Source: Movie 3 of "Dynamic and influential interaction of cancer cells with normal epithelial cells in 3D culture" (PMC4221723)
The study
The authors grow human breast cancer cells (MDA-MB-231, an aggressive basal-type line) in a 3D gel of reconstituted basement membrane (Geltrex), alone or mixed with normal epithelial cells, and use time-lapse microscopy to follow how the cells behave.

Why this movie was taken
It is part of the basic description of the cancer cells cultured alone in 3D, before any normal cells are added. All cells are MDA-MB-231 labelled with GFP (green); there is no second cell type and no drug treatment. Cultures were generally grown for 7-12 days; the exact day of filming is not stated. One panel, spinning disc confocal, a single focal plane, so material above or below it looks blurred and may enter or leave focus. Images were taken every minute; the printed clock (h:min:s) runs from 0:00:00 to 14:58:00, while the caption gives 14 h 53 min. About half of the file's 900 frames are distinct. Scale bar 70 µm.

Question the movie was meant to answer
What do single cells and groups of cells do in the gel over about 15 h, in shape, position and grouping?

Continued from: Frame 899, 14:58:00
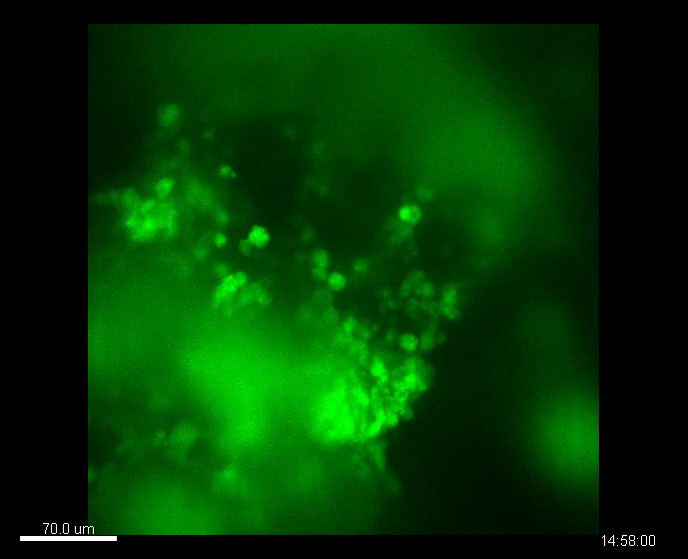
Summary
MDA-MB-231 cells in this gel move between single cells, chains and aggregates, probably through weak contacts and changing matrix grip. Early on, spindle cells lie along a bridge between the large aggregate and a blurred mass (0:00:00). Through about 10:52, loose cells cycle between stretched and rounded forms within minutes. They gather and part over tens of minutes, and the bridge re-forms repeatedly (3:20, 4:34, 9:40). Some travel as rounded single cells. One group moves about 60 µm together (8:50–9:40), then scatters.

The aggregates last longer but converge: the large one shifts about 35–40 µm while a second enters at the field's edge (about 1:40) and advances about 45 µm the opposite way by 11:54. The large aggregate's attached cells form a finger-like row (4:34), lose and regain a tip cell (6:08–7:12), contract into a knob (8:40) and loosen into a grape-like group (11:54). A cluster is shed at 12:20. Loose cells appear to merge into the field-edge aggregate (12:50–13:02). By 14:58 the large aggregate's margin is many rounded bodies and few loose cells are spindles. No division was confirmed. Loss of focus may exaggerate the late loosening.

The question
The movie answers the question partly. It is clear about shape: loose cells alternate between spindle and rounded forms, with processes up to about 35 µm (7:38, 13:46–14:00). It is also clear that single cells and small groups move, join and separate (9:40, 12:20), while aggregates shift, approach each other and change their margins (compare 0:00:00, 8:40 and 14:58).

It does not settle net exchange between loose cells and aggregates. One tip cell left and returned, one cluster was shed without clearly escaping, and one small group probably joined the field-edge aggregate. One focal plane and uniform labelling prevent reliable counting or tracking, and this is a single field.

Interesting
1. The large aggregate's saturated core narrows from about 55 µm to about 40 µm by 11:54 as its flank group expands, and is almost gone by 14:40. The out-of-focus GFP haze rises meanwhile, so bleaching alone is unlikely. Core cells may be feeding the margin. Confidence is low, because a different optical section would look similar. Z-stacks with sparse nuclear labels would track transfer.

2. Loose cells change shape partly in waves. In a rough automatic count, about 40% are at least twice as long as wide in the first two hours, 20–25% from 2 to 4 h, 43% from 4 to 5 h, and 12–22% after 8 h, while some rounded cells still travel. The late rounding could be a shift toward low-adhesion, contractile movement; matrix loss, phototoxicity or focus change could also explain it. A companion movie of these cells, also filmed every minute, keeps about 25–40% elongated cells, so minute-by-minute imaging alone need not cause it. Confidence is moderate for the shape trend, low for the cause. Tests: low-light 3D imaging with an actin reporter, and integrin, protease or ROCK inhibition.

3. The large aggregate and its smaller neighbour move one way while the field-edge aggregate moves the other, and a blurred mass below stays within about 2 µm, so stage drift is excluded. This may be an early stage of aggregate coalescence, which MDA-MB-231 cells in Matrigel complete over several days (PMC6590889). Cells may be pulling through the gel or along bridges. Confidence is high for convergence, low for traction. Embedded beads, matrix imaging and myosin inhibition would test this.

